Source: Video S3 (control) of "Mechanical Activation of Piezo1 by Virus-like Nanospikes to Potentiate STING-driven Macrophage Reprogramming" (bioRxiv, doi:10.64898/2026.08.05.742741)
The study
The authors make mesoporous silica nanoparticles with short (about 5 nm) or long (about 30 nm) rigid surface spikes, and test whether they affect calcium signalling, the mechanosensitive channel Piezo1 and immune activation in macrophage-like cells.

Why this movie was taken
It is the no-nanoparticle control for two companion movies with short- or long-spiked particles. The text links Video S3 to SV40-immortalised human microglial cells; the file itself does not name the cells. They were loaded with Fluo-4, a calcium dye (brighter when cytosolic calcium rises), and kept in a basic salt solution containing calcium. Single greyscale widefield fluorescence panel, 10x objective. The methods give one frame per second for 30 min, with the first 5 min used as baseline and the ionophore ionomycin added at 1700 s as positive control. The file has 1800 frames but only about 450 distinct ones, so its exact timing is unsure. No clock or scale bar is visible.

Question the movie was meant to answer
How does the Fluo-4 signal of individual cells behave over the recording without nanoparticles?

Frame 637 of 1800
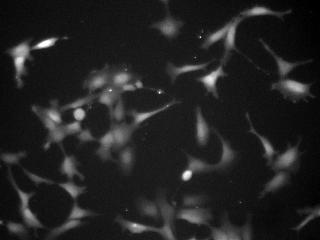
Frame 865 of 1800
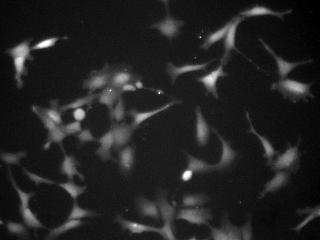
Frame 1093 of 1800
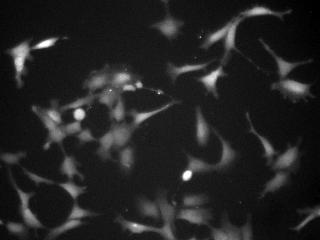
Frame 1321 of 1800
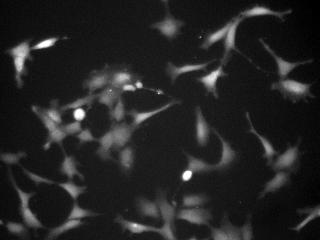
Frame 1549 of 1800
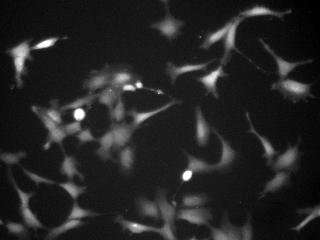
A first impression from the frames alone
The oval rounded body has its own beaded thread, which becomes visible as the body refills with signal. The notes describe a thread only at the small compact bodies. In the close-ups a fine, interrupted line runs from the lower end of the oval body to a small round, partly hollow-looking bead near the lower cluster. It is undetectable or barely visible early, traceable by about 975 and clear by 1549 to 1797, while the body goes from its dip back to saturation. Tethering by a thin strand would therefore be shared by more than one of the calcium-loaded bodies. Inference: the strand is a retraction fibre or membrane nanotube whose lumen is continuous with the body, so its Fluo-4 signal rises with it. A pre-existing fibre revealed by better contrast or focus is the main alternative. If continuous, a dying cell could pass calcium or material to a living neighbour, yet no neighbour is seen to respond.

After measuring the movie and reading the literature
A faint thread brightens when nearby cells do
A faint beaded thread joins a bright oval cell body to a bright bead at a neighbouring cell from the first frames, and it brightens in the same direction as most cells but more strongly; nothing in the movie shows that the oval body is passing calcium along it.

The first reader saw a thread that seemed to emerge as the oval rounded body regained its calcium-dye signal. Whether the thread is a tube open to that body cannot be tested here: there is no bleaching, membrane label, death marker or focus stack.

The thread, one in one movie, is real but does not emerge. Averages show it from frame 1, running from the lower left of the body to a bead beside the lower cluster. Its contrast in frames 1-100 is 2.69 +/- 0.12 grey levels against about zero on mirror and empty paths. The bead is brightest at its centre, not a ring.

It does brighten, 2.7- to 2.95-fold from its low near frame 300 to just before frame 1700. Glare is excluded by the flat mirror path; drift is negligible and no consistent focus trend is seen. The direction is common: 52 of 67 cell blocks and 47 of 59 other faint segments rise. The size is not: none of the 67 cell blocks and only 2 of the 59 segments rise as much as the thread's lower confidence bound. One of those two is the thread at the compact bodies. Weak signals in the compressed file do not all inflate this way, so the excess remains unexplained.

Does the body feed it? The body is fully unsaturated only in about frames 100-720. There the thread correlates with the body at 0.51 but with remote cells at 0.77 and 0.90. Once the lower lobe is allowed for, the link to the body becomes -0.42; allowing for the adjoining cell it is 0.03; allowing for two remote cells it is +0.35. These mixed results rest on 24 time bins and do not favour filling from the body.

Near frame 1705 the thread steps up with 67 of 67 cell blocks, and no order can be resolved. The Methods place ionomycin at 1700 s. That the thread contains calcium-responsive dye is therefore a fair inference; the cause of its slow rise is not shown. The lower cells also brighten, but nothing shows the thread drives them.

The paper's control curve shows the same dip, climb and jump for cell bodies. I found no mention of the thread; the supplement's pictures could not be opened. The nearest paper opened, on nanotubes carrying calcium signals between neurons and astrocytes, stimulated one cell and tested the other.

I conclude that this is a pre-existing thin process or fibre that brightens when most cells do. Its larger rise is the loose end.

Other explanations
1. Lumen shared with the oval body and filling from it (about 10%). For: the line reaches the body edge at this resolution; smoothed r with the body edge 0.98; the rise is larger than in cells; partial correlation with the body after removing two remote cells +0.35. Against: in the unsaturated window (24 bins) the thread correlates with the body 0.51, but with lobe 0.74, soma 0.82 and two remote cells 0.77 and 0.90; thread-body after removing the lobe is -0.42 and after removing the soma 0.03, whereas thread-lobe after removing the body is +0.71. The body edge gives 0.77, part of it perhaps geometry. No front or moving bead seen.
2. Process of the lower cell or bead that merely touches the body: a sub-case of the best explanation. For: lower end brighter, and fast fluctuations follow the bead (0.74, inflated by blur) more than the body edge (0.38-0.41).
3. Beaded apoptopodia of a dying cell (about 5%): no extension or shearing seen, no death marker.
4. Focus or contrast change (about 4%): no consistent width or sharpness trend; a small z shift is not excluded.
5. Glare (<2%): mirror path flat.
6. Compression creating the line (<2%): same path in every averaged window; its amplitude may be distorted.

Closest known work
Nearest: PMC3469499 (passages opened): nanotubes between neurons and astrocytes transmit depolarisation and calcium signals after one cell is stimulated. Same: thin link, calcium dye. Differs: donor stimulated and receiver tested there; neither here.
PMC5788888 (passages opened): myeloid nanotube review; calcium fluxes between dendritic cells up to 500 um within seconds, lost on M-Sec knockdown; requires F-actin and no substrate contact, untestable here.
PMC5485076 (passages opened): apoptotic PC12 cells linked to viable cells by nanotubes passing phosphatidylserine membrane. Differs: no death evidence here.
PMC4490561 (passages opened): beads-on-a-string protrusions of apoptotic monocytes that extend rapidly and shear. Same: beaded look. Differs: ours is static.
PMC8527836, PMC10195781 (search entries only): microglial nanotubes. PMC9786993 (search entry only): retraction fibres and migrasomes.
Left as new: only the unexplained larger rise of this one thread.

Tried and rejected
Rejected as causes: glare, drift, consistent focus change; hollow bead and moving beads not seen; order of onset not resolvable (upper-thread onset 1732 reflects low signal, half-rise 1726).
Failed measures, not counted: automatic ridge finding missed the known thread; a Gaussian local-contrast test gave a meaningless ratio for the known thread (-9.88), so its weak-signal result is dropped and was redone with a metric that recovers the thread.
Companion processes: 2 of 8 points had negative contrast and are invalid; of the 6 left, 5 rise x1.79-3.34 against x1.46-1.50 for their cell bodies and 1 falls to x0.32. Background was not local and the long-spike cell body nears saturation (251), so this is only suggestive. One link in that movie rises x1.25 (5.34 to 6.69) beside a saturated cell.

